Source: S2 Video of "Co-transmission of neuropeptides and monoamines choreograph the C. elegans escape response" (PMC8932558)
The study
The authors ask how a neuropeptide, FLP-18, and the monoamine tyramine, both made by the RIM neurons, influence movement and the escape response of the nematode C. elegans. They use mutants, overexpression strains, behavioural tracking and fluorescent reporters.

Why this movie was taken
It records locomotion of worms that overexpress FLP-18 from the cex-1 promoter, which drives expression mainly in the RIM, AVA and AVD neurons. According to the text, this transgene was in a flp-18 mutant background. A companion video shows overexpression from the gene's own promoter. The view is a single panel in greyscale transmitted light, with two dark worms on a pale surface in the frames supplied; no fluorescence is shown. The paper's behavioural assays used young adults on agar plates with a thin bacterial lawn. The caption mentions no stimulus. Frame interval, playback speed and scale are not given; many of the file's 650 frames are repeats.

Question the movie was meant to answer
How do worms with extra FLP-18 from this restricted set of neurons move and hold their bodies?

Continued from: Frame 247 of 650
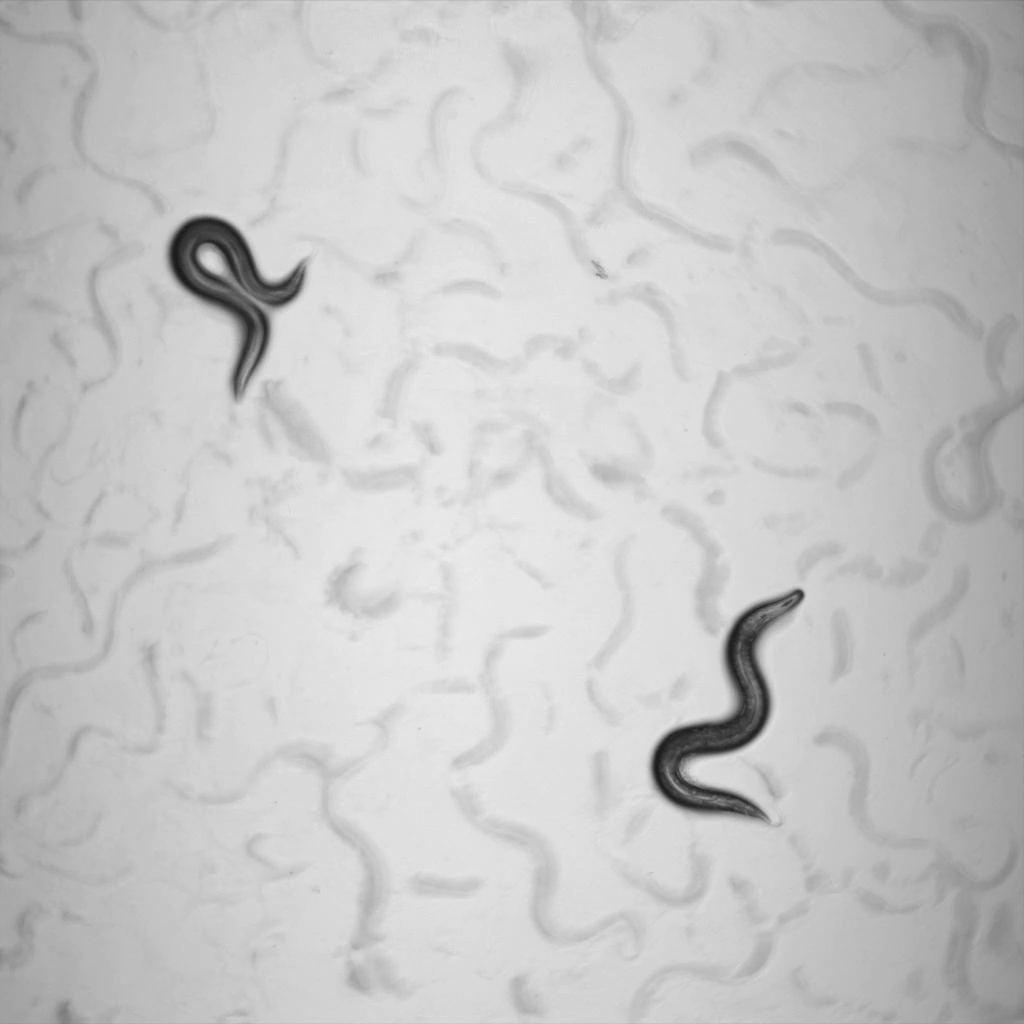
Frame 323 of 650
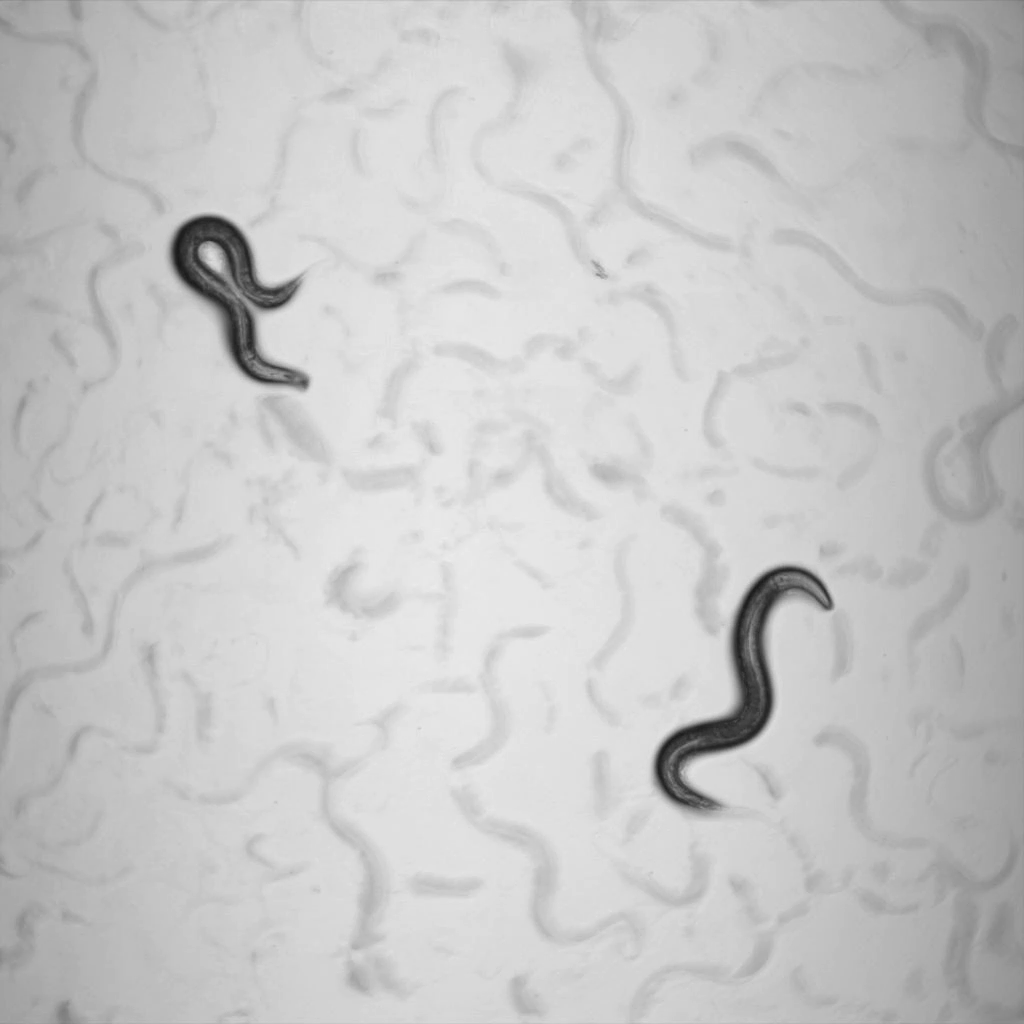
The left worm makes a brief, abrupt reversal, so AVA/A-type drive probably flares and then fades. It slides back by about a tenth of its length early in the interval, its head is pulled straight in, and its tail pushes out into a short hook. This retreat is much faster than the creeping before and after it, and the right worm does not join it, so a shared disturbance is unlikely. The left worm then pauses, extends its neck and slowly draws its tail in again, regaining about the same distance while its head keeps swinging from side to side. The fold persists.

The right worm crawls slowly forward, probably under modest AVB/B-type drive. Its tail slides inward along its own track by roughly a tenth of a body length, while the midbody bends stay nearly fixed on the surface. Relative to the body, those bends therefore move tailward, so fixed bends alone do not mean the wave has stopped. Its head alternates to one side, then the other, then swings back into a deep hook. Head motor neurons such as SMD and RMD are probably driving these bends, with little suppression.

Head alternation is thus intact in both worms while forward propulsion is slow. Excess FLP-18 might weaken sustained propulsion, but slow movement on food could look the same.

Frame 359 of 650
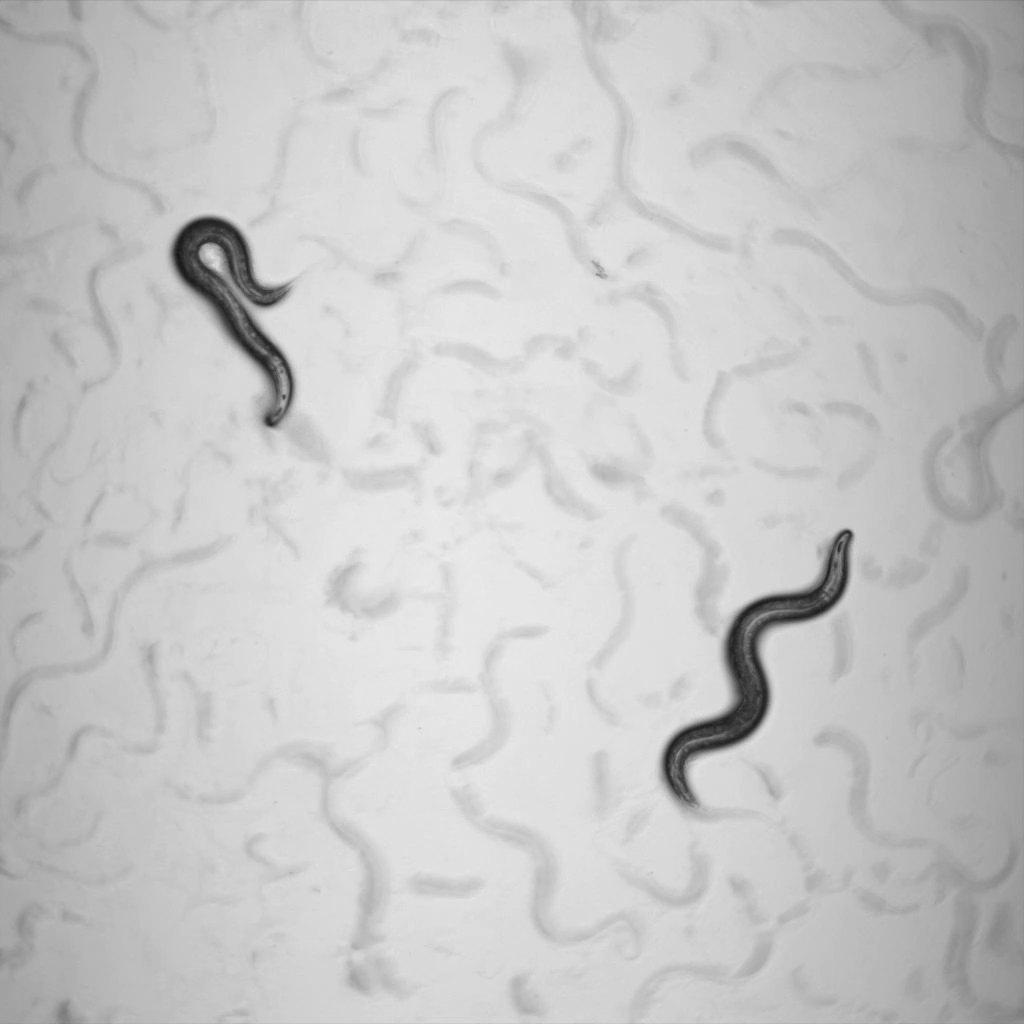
The right worm keeps crawling forward slowly, and its head bends now feed into the body wave. The deep head hook opens quickly as the head swings to the opposite side. The head then extends more gradually and the neck takes up this new bend, while the tail draws in along its track by roughly 5% of a body length. In other work, B-type motor neurons sense the bend ahead and pass it tailward; that coupling probably works here. The worm now carries a fairly regular, shallower wave, which argues against a permanently exaggerated bend.

The left worm's head flexes to one side, straightens, returns, then straightens and bends to the other side. Its tail slips in only slightly and the fold stays in place, so forward drive is probably weak, though net progress is forward. Head oscillation without much propulsion suggests the limit lies in drive to the body. Excess FLP-18 could lower that drive, but ordinary slow movement on food remains possible.

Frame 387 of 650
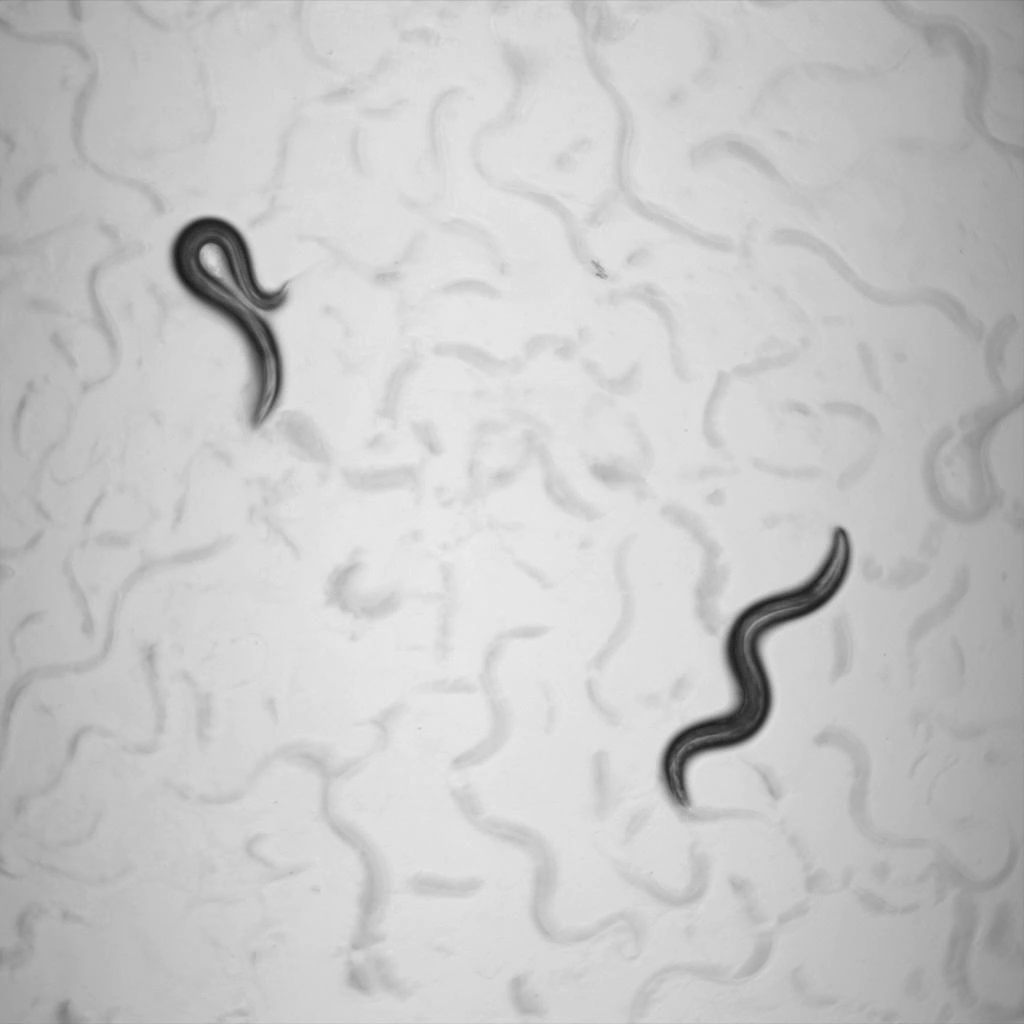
Both worms crawl forward weakly, then slip back at nearly the same moment, so a brief shift from AVB/B-type toward AVA/A-type drive is probable. The left worm's head first flexes into a deep hook, straightens and extends, as its tail creeps in slightly. Its head then withdraws abruptly by about 5% of a body length and its tail hook tightens, bringing the posterior body against the neck. The right worm's head and tail advance by only a few percent before its head drops back by about as much, with its midbody wave held.

Two worms withdrawing together suggests a shared trigger, such as plate vibration. In other work, touch receptor neurons relay vibration through AVD and AVA, both likely carrying this transgene. The lawn itself shows no shift or loss of focus at that moment, so no disturbance is visible and coincidence remains possible. If a disturbance did occur, these reversals are not purely spontaneous and say less about excess FLP-18. Whether they continue is not yet visible.

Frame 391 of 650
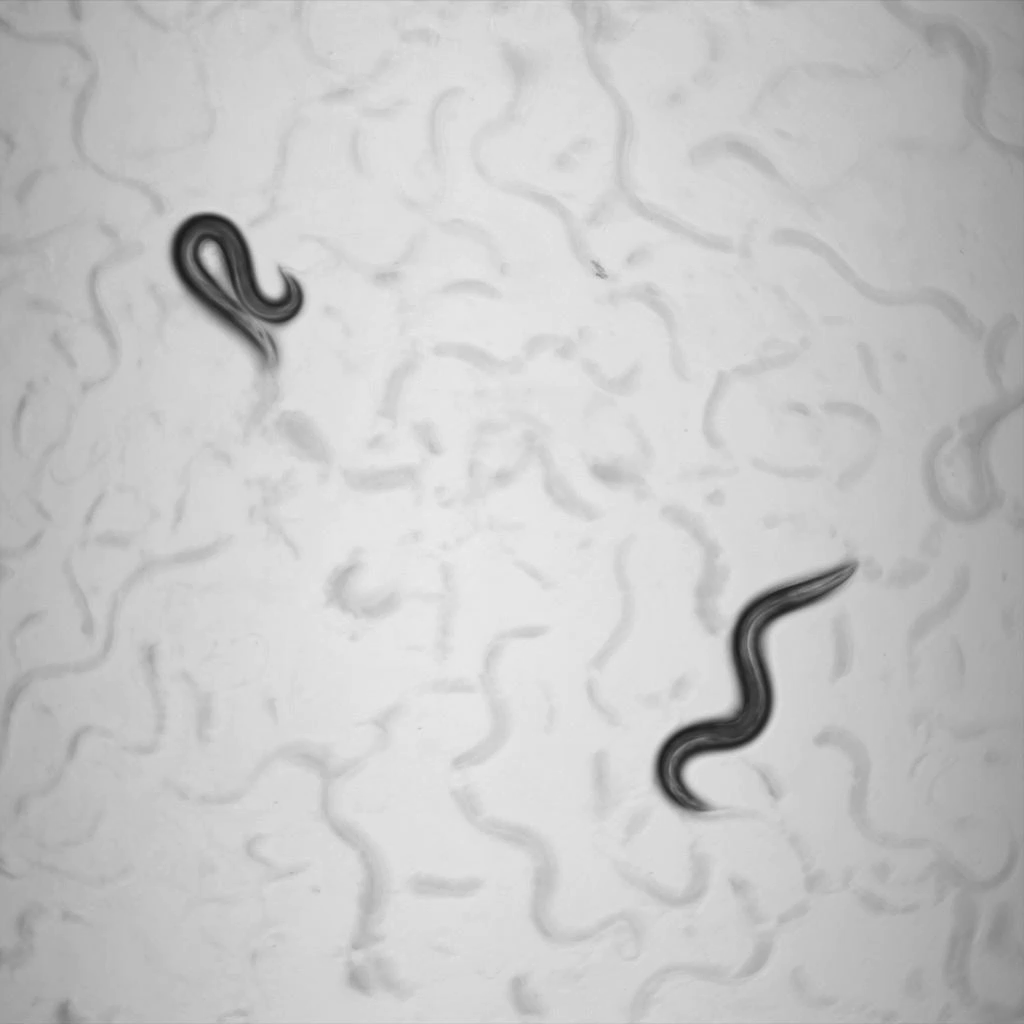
Both worms continue to reverse, so the near-simultaneous withdrawal was a real switch to backward drive, probably AVA and A-type motor neurons. The left worm's head slips straight back by about 15% of its length, leaving an imprint, while its body slides through the nearly fixed fold and its tail curls into a deep hook. The right worm goes less far: its tail pushes back along its old track by under a tenth of its length, deepening the posterior bend.

The shared timing still favours a common disturbance, though none is visible. The left worm had been nearly stalled, so its rapid retreat shows that its muscles can propel the folded body. This supports limited forward drive, rather than weak muscle, behind its earlier slowness.

The right worm's head hook straightens first, and the left worm's head stops swinging. In other work, RIM tyramine relaxes neck muscles through LGC-55; that is plausible here, but any FLP-18 effect remains untested.

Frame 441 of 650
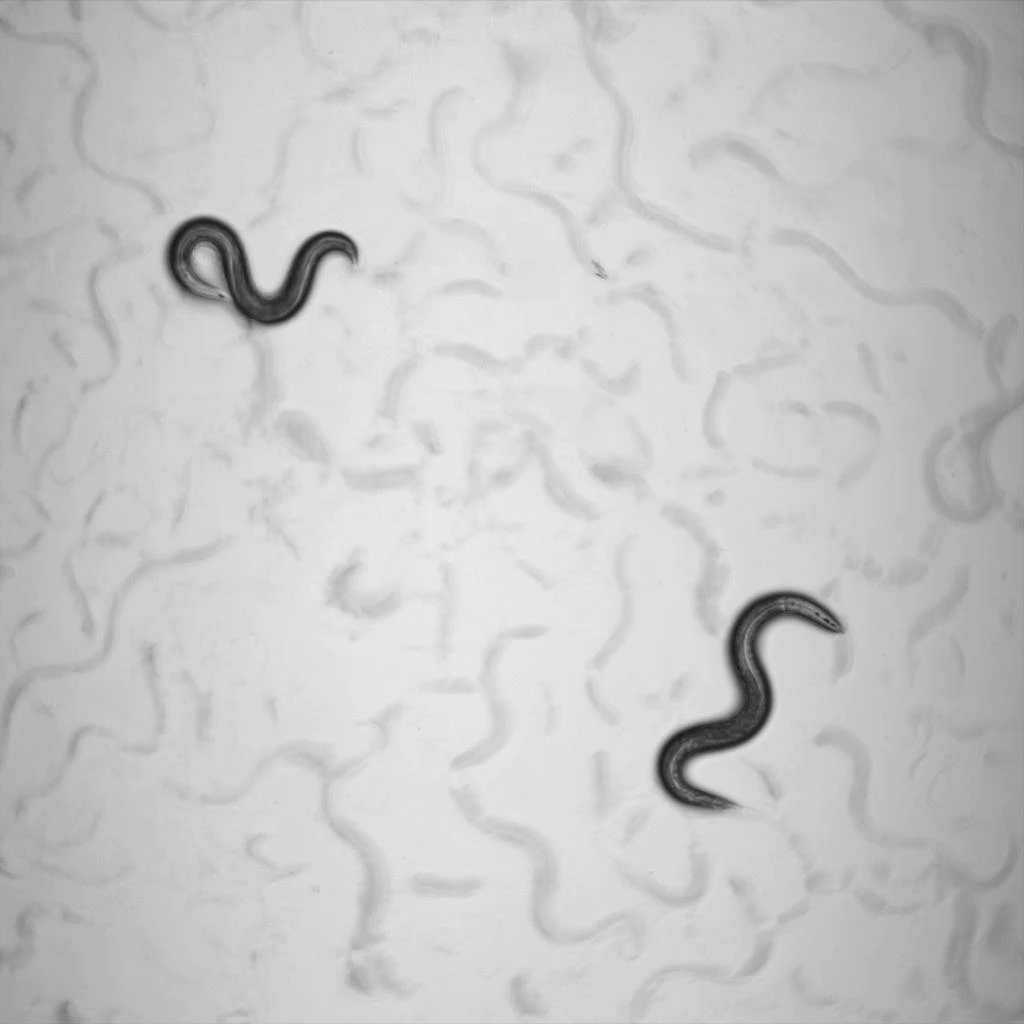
The left worm reverses in two bouts with a pause between. At first its head slips back by about a tenth of a body length, while its tail hook opens, swings out and begins to bend the opposite way. Its posterior muscles thus complete an alternation, and the once-folded body now carries a deep wave. Backward drive then wanes: its head creeps out and flexes, but its tail hardly draws in. Finally its head withdraws by roughly a tenth again and its tail curls further into the new bend, so AVA/A-type drive has probably returned.

The right worm's tail pushes back a little more, then its midbody wave holds while its head bends into a hook and partly straightens, so any head suppression has probably lifted.

It does not clearly join the second withdrawal, which makes another shared disturbance less likely. Nose contact with the left worm's own body could have triggered it. Excess FLP-18 might favour such repeated reversals, but a control is needed.

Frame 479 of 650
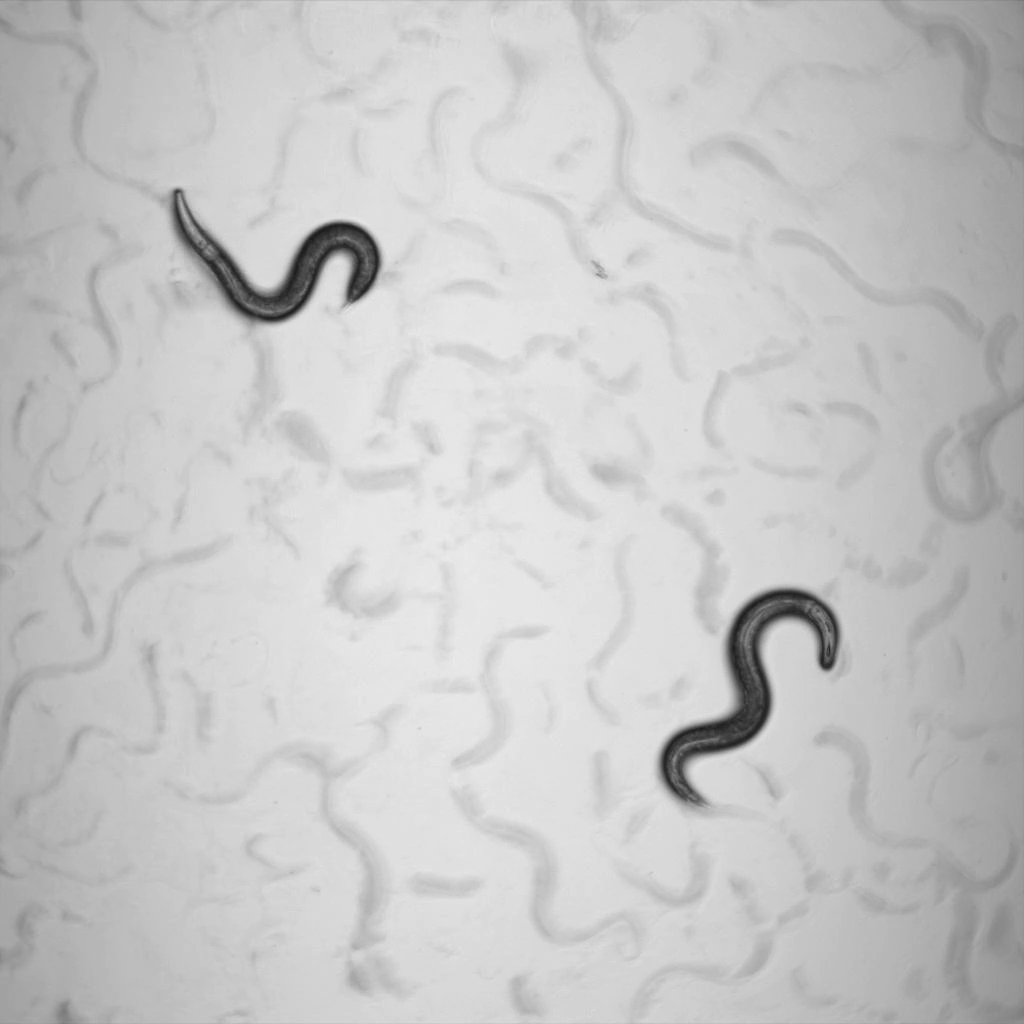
The left worm completes its renewed reversal, then reorients, so AVA/A-type drive probably persists and then wanes. Its head first slides straight back around its loop, staying on its own track, while its tail pushes past the fixed bend and curls further. In total it backs up by about a quarter of its length, and its body takes the shape of a deep M of alternating bends. While the body is still sliding back over its last tenth or so, the head and neck muscles release their bend and swing the head outward, off the track. Once the body stops, the head reaches further out and ends pointing nearly opposite to its earlier direction. Head bending thus returns slightly before backward movement ends. Tyramine-dependent suppression may lift as the reversal winds down, or be weakened here; one bout cannot tell. The backing also frees the nose from its own body, consistent with contact as a trigger. Forward crawling is not yet visible.

The right worm creeps forward, its tail drawing in by under a tenth of its length while its head bends into a deep hook. Both worms therefore coordinate waves and alternation; excess FLP-18 could still affect bend depth or reversal frequency, but no control is available here.

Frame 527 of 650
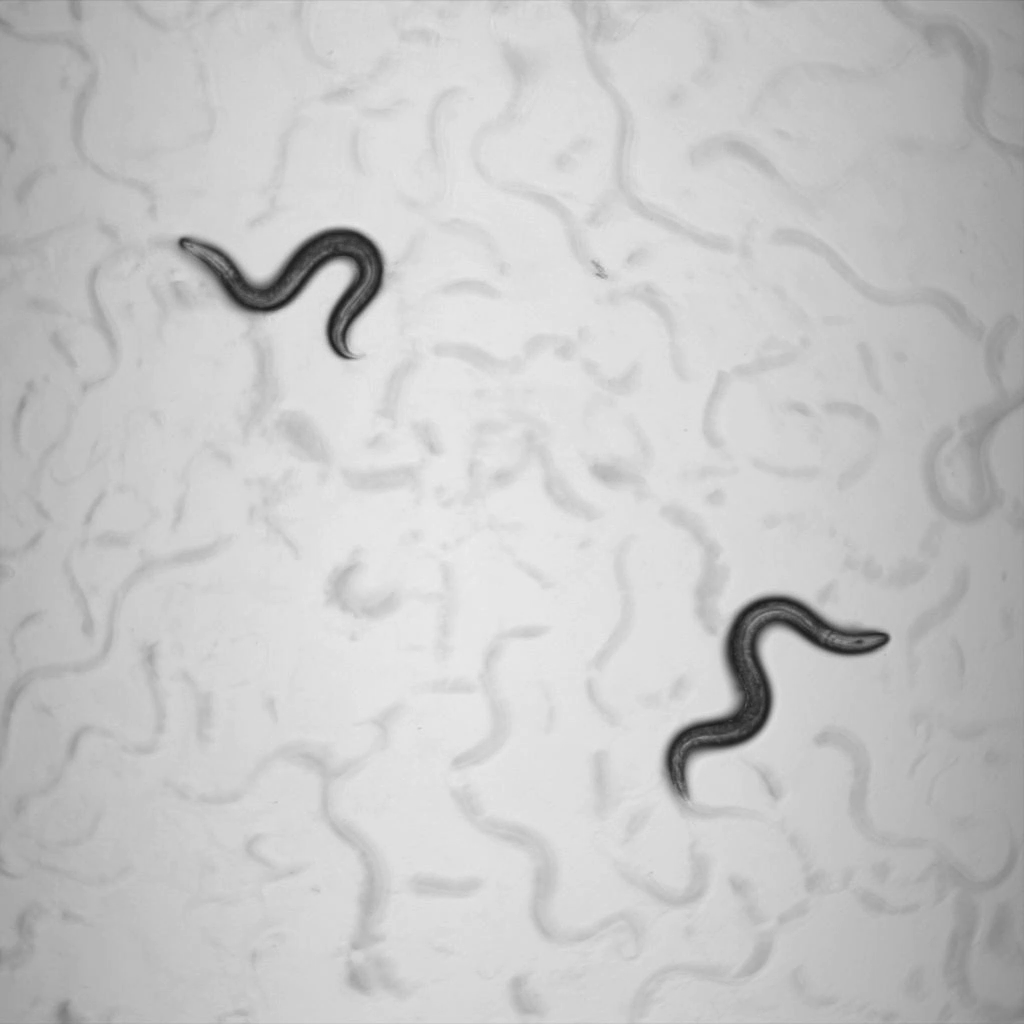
The left worm resumes forward crawling, then abruptly reverses again, so AVB/B-type drive probably wins only briefly before AVA/A-type drive returns. Its head first curls into a hook, then extends and bends the opposite way as the neck takes up the bend, advancing by about a tenth of a body length. The worm then slips back by roughly a quarter of its length, much faster than it advanced. The tail pushes past the nearly fixed bend and its tip flexes the opposite way, while the head follows back without wide sweeps, consistent with tyramine-dependent suppression.

The nose was clear of its own body this time, so self-contact cannot explain this reversal. Nor does the right worm reverse: its head hook opens and bends the other way as it creeps forward by about 5%. A shared disturbance is therefore unlikely here. Repeated short forward runs ending in reversals would fit FLP-18 biasing the reversal circuit, but one worm without a control cannot establish it.

